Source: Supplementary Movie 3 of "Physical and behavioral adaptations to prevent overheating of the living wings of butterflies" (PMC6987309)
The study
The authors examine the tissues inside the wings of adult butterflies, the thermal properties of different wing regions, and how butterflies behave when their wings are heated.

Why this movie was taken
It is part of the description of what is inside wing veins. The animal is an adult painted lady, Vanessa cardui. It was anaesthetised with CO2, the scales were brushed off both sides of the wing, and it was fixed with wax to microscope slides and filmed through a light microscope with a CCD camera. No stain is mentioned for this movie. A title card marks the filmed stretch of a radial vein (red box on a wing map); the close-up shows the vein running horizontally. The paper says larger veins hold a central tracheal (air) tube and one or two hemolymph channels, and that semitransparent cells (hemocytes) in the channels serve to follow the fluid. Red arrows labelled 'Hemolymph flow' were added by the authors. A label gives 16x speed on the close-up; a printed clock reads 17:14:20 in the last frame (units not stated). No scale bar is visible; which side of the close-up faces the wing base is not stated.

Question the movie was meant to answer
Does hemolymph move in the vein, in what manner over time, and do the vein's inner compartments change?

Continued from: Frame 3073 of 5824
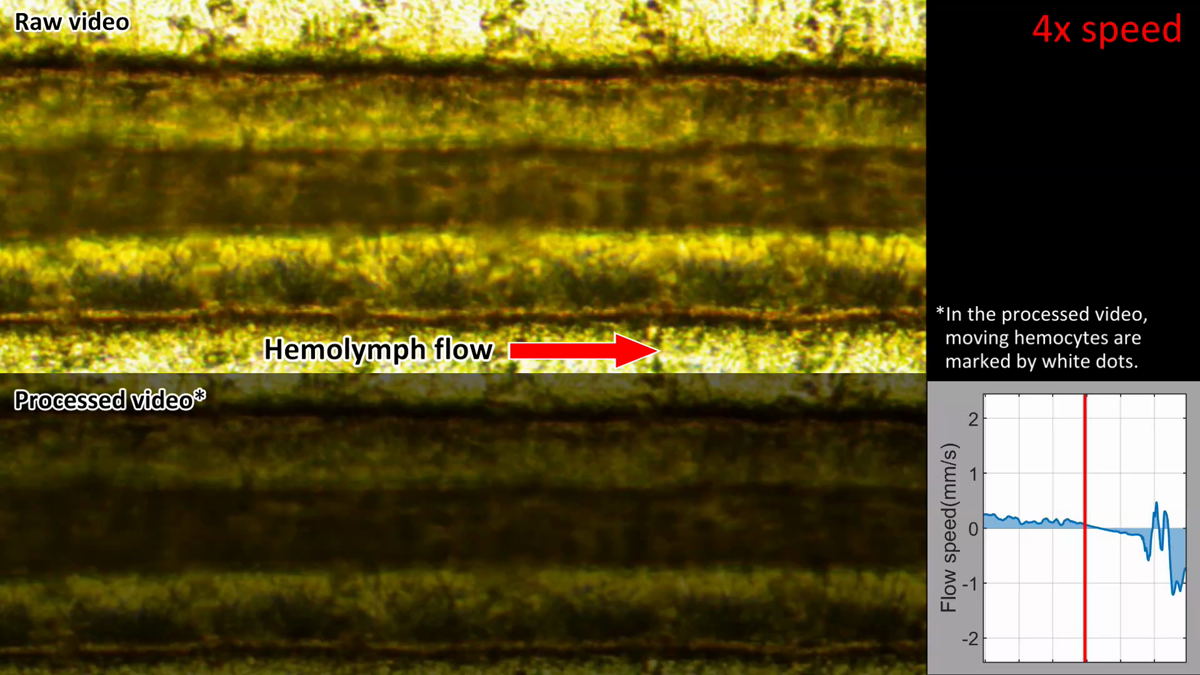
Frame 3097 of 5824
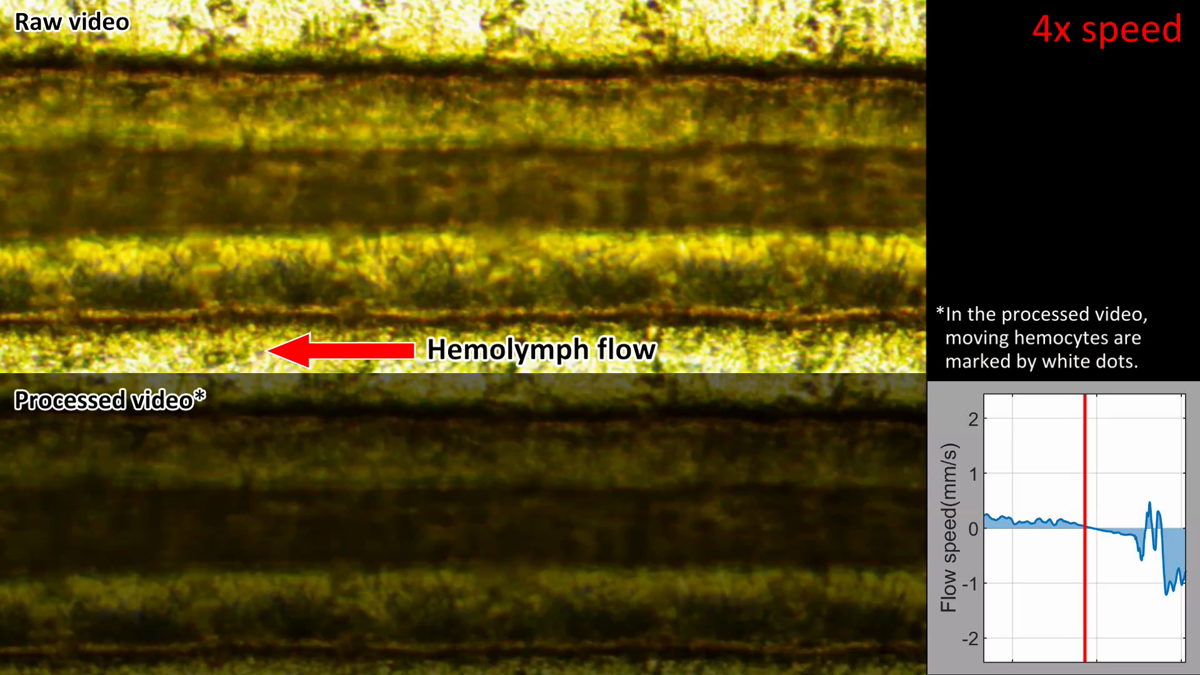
Hemolymph passes through standstill, and net flow tips from filling to draining. This is the first inflow-to-outflow turnaround the movie shows without a cut. The speed trace slides smoothly toward zero and the authors' arrow flips toward the base. No moving hemocytes are marked on either side of the switch, so the exact moment rests on the trace and arrow, which may be interpolated where there are few cells to track.

The trachea stays dim and at about a third of the vein. It has just passed its narrowest and has begun to widen by a barely measurable 1%, so local tracheal volume turns at about the same time as flow, or slightly earlier, with no abrupt stroke. This is probably a near-balance of pressures drifting into a slight backward seep, perhaps with the pump resting. Active emptying seems to be a separate, later step: the trace ahead stays near −0.1 mm/s for a while before the sharp swings and strong outflow.

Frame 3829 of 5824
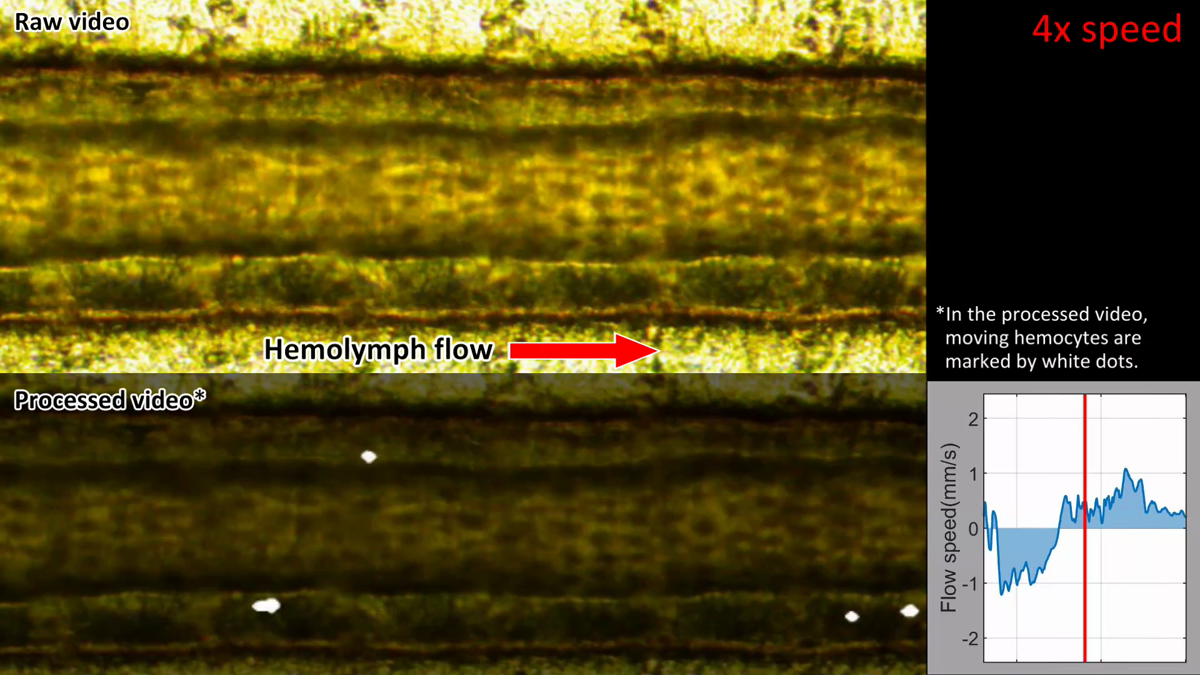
The wing has emptied in an active step and begun to refill, so the tidal cycle repeats, this time without a cut through standstill. During the slow basal seep the trachea creeps about a sixth wider. It then swells suddenly as flow dips to about −0.5 mm/s toward the base, and keeps swelling through the two brief inward surges. By the time the strong outflow reaches its peak near −1.2 mm/s, it already fills about half of the vein. Most tracheal expansion thus comes early, while hemolymph keeps draining in weakening pushes with little further widening here. More distal stretches are probably still inflating or emptying.

The trachea passes its widest a few seconds before the arrow turns outward. Flow toward the margin is now about 0.4 mm/s and the trachea has narrowed by about an eighth and dimmed; the trace promises stronger inflow. Local compression and flow are therefore coupled but not in step, with the trachea changing ahead of the fluid.

Marked hemocytes appear in both channels during outflow, so the squeezed narrower channel stays open.

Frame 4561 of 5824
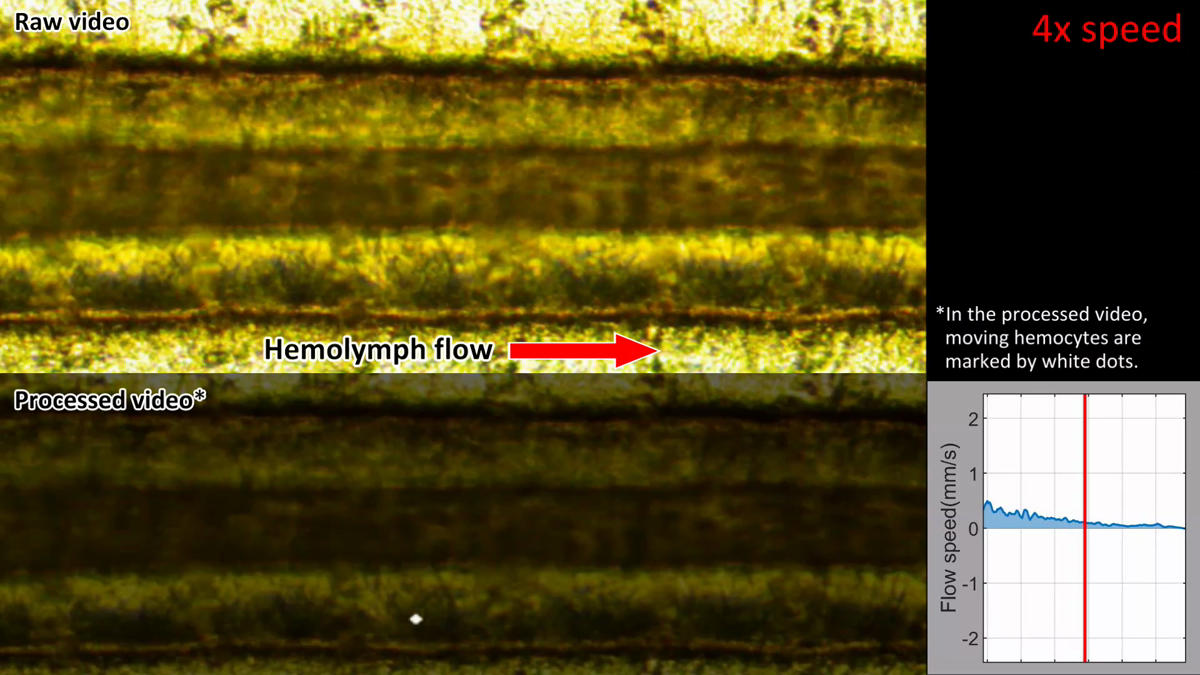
The wing has refilled and is settling again, with most of the tracheal contraction done early. The trachea narrows from about half of the vein to roughly two-fifths by the time inflow peaks near 1.1 mm/s. It is dim and not much over a third of the vein as speed falls to around 0.3 mm/s. Both channels widen as it shrinks.

The trachea then creeps about another tenth narrower and slightly darker while inflow ebbs, and levels off only as speed nears 0.1 mm/s. Slow local filling therefore accompanies the tail, while the early, larger change again ran ahead of peak flow, which fits distal stretches filling later than this one. The smooth fading again suggests passive settling after an active phase, and the trace ahead fades toward zero.

Marked hemocytes appear in both channels early, then only in the wider one, dwindling to few or single cells. Reopening the narrower channel brings no obvious increase in its share of cells, so my resistance idea, with more cells taking the wider path, remains plausible.

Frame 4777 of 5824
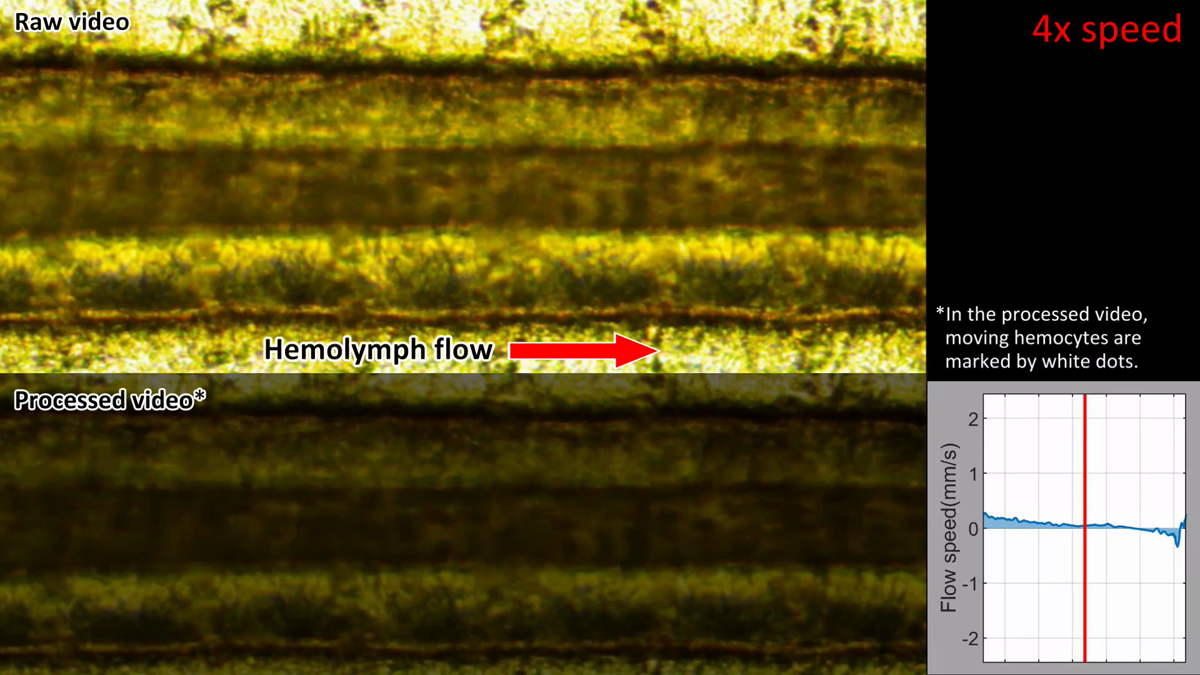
The filled wing is now almost at rest, and nothing structural changes in this stretch of vein. Inflow fades from about 0.1 to roughly 0.04 mm/s, while the trachea stays dim at about a third of the vein and both channels keep their width. Moving hemocytes are still marked now and then, one or two at a time and all in the wider channel, with fewer toward the end. With so few cells to track, the low speeds are only approximate, and slow or stationary hemocytes could still be present.

A fixed trachea during this fading flow fits pressures evening out along the vein, with little or no pumping reaching it. The contracted trachea therefore seems to be a stable resting state that the wing holds between active steps.

The trace ahead drifts through zero into a weak basal seep, then dips sharply to about −0.3 mm/s and swings back inward. This resembles the lead-in to the last emptying, so another cycle is probably about to start.

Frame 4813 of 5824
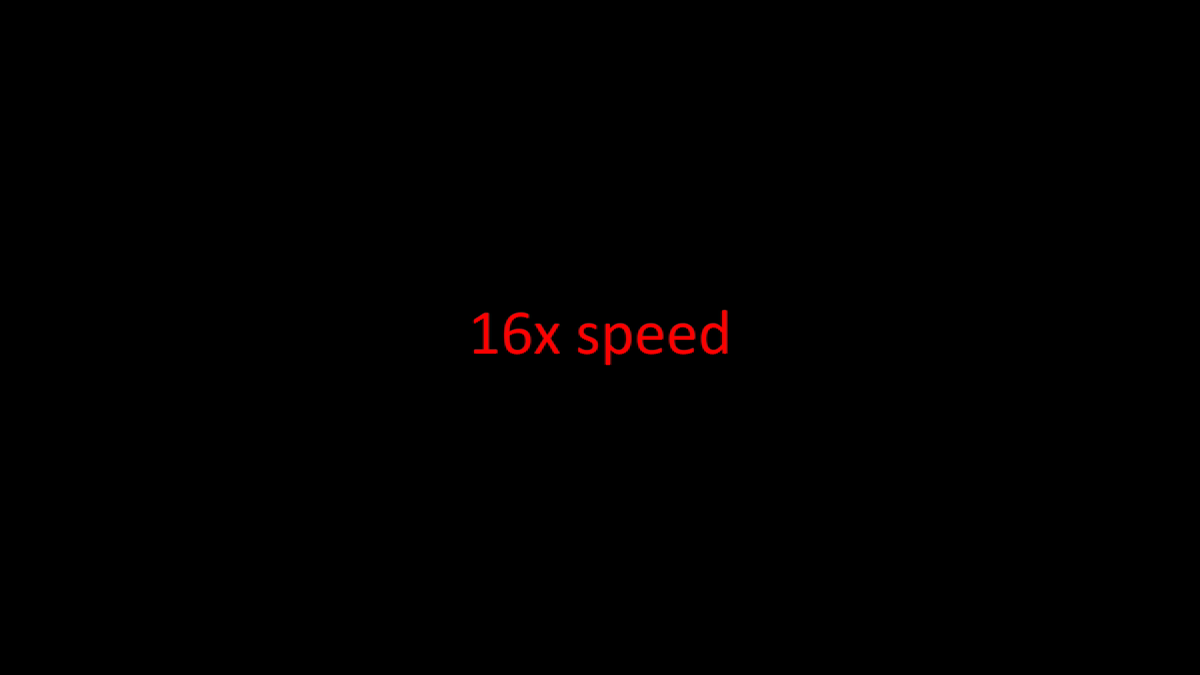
The wing's physiology cannot be read in this interval, because the 4x clip fades to black and a card announces 16x playback. When last visible, the vein was filled and hemolymph was still creeping outward at about 0.04 mm/s, with the trachea contracted. The next emptying, which I judged likely from the trace ahead, therefore remains unseen, and whatever state the vein shows next may come from a different time.

The faster playback should show several fillings and emptyings together, testing whether the alternation is a regular rhythm and whether the trachea returns to the same narrow and wide states each time. Changes will look several times quicker than in the 4x clip, so an abrupt-looking tracheal expansion must not be taken as faster physiology. The vein stayed under CO2 and wax fixation as far as is stated, so its rhythm may differ from that of a free butterfly.

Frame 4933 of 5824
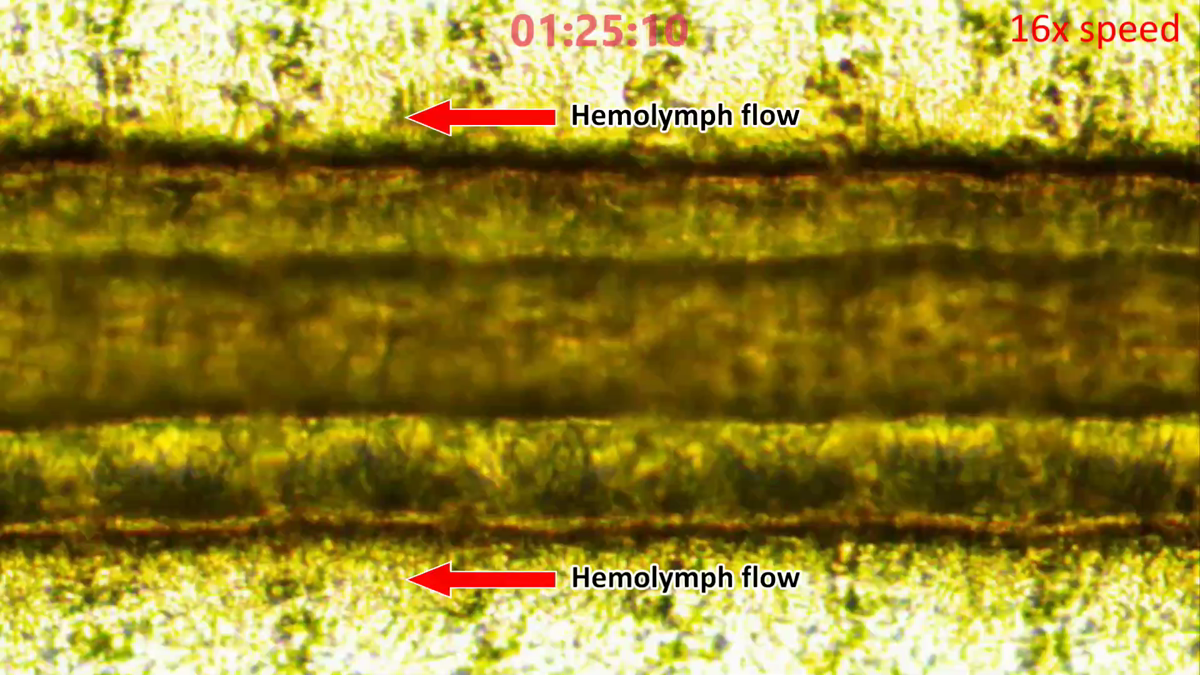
The wing has left its filled resting state and begun to empty, with the trachea inflating at the expense of both hemolymph channels. The trachea widens from about a third to roughly 45% of the vein and transmits more light, while the cuticular walls hold still. Both tracheal borders move outward by similar amounts, so the tube expands on both sides and squeezes each channel, leaving both open. It has not reached the width of over half seen in earlier emptyings, so expansion is probably still under way.

The authors' flow arrows point toward the base and appear while the trachea is still close to its resting width. If the printed clock reads minutes, seconds and frames, the main widening follows within about 11 seconds. Individual hemocytes cannot be followed, there is no speed trace here, and the arrows are absent before that, so whether flow or inflation came first stays open. The return of the same narrow, dim starting state supports it as a repeatable resting position.

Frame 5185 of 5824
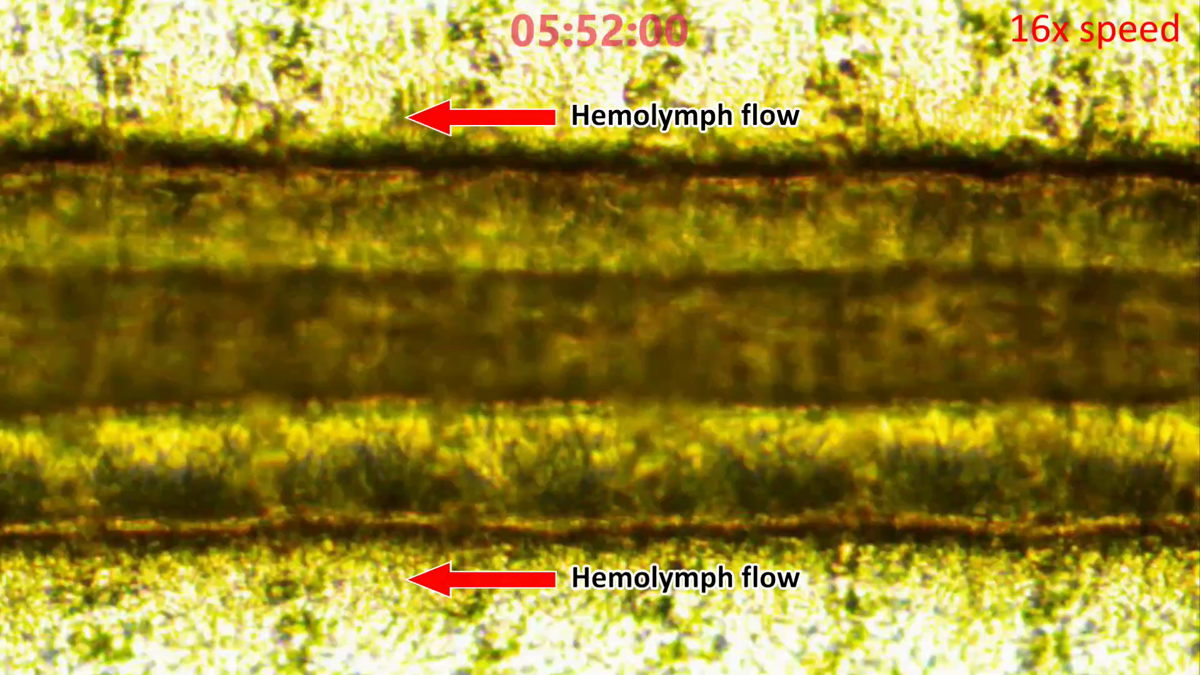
The wing completes another tidal cycle, finishing its emptying, refilling, and then apparently starting to drain again. The trachea brightens and swells from a little over 40% to nearly 60% of the vein, squeezing both channels without closing either. Under the outward flow arrow it then shrinks to under two-fifths, dims, and settles at about a third while the cuticular walls stay put. The basal arrow accompanying expansion and the outward arrow accompanying contraction support my inference that the wing was emptying at the start.

The clock advances steadily enough to be read as minutes and seconds. The trachea then holds its contracted state for at least 85 seconds under the outward arrow, so the wing spends more time filled than drained, probably while residual inflow settles.

Once the arrow turns basal, both tracheal borders have shifted slightly outward. This may be the start of the next expansion, roughly 4.5 minutes after the last, which suggests a slow rhythm; what drives it remains unseen.

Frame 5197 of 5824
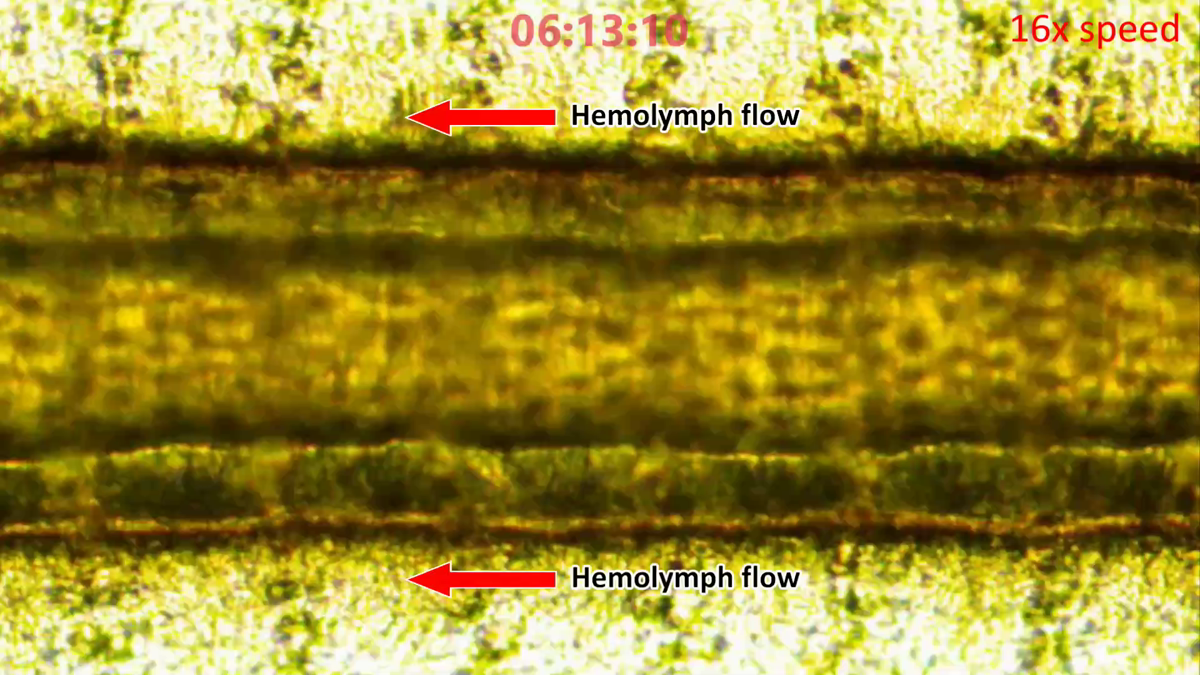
The wing enters the active step of emptying: the trachea inflates and hemolymph is displaced toward the base. The trachea widens from just over a third to about half of the vein in one step, then by a smaller step to about 60%, while brightening. Both of its borders move outward and the cuticular walls stay put, so each channel loses roughly 40% of its width but remains open. This confirms that the slight shift seen before was the start of an expansion.

The printed clock advances in jumps of about 11 seconds and the vein's state changes with it, so these two steps span about 21 seconds and the expansion cannot be timed more finely here. In the 4x section the main swelling took roughly 10 seconds, which fits. Such speed, after the long filled rest, suggests a sudden pressure change more than passive drift; suction from the thorax or a heart reversal could cause it, but neither is visible. Dark patches along the wider channel stay in place despite the squeeze, so they are probably attached wall tissue and not drifting hemocytes.

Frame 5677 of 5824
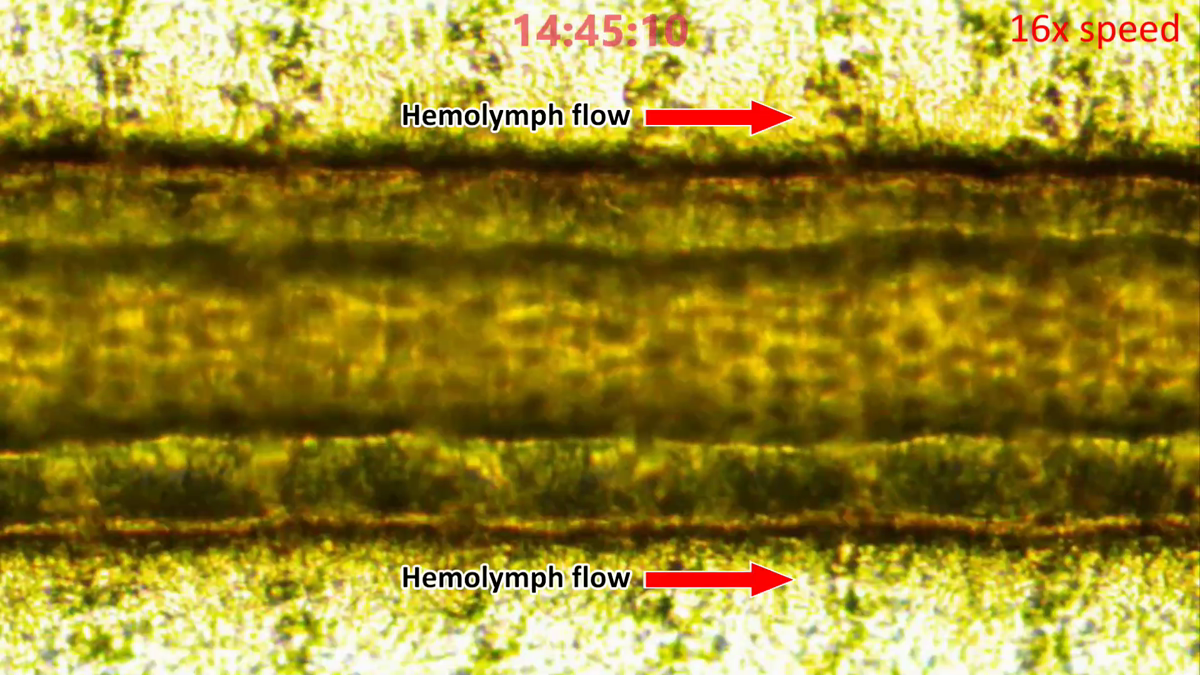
The wing runs through two more tidal cycles, refilling, emptying, refilling, emptying again, and it has just begun to fill a third time. The trachea alternates between the same two states, dim at about a third of the vein and bright at nearly 60%, while the cuticular walls stay put, so both are repeatable.

The trachea passes the midpoint of its expansion near 9:50 and again near 13:38, and did so before near 6:00. The cycle therefore lasts about 3 minutes 50 seconds, shorter than my earlier 4.5, and matches the spacing of the two expansions in the 4x section. Such regularity suggests a rhythmic driver, perhaps periodic heart reversal, though none is visible.

Flow direction and tracheal shape turn together, within the 11-second steps of the clock. From about 13:09 the arrow is basal and the contracted trachea is already creeping wider, the slow seep before the abrupt swelling. Now the arrow points outward and the trachea, though still about half of the vein, has lost about a sixth of its greatest width and dimmed.

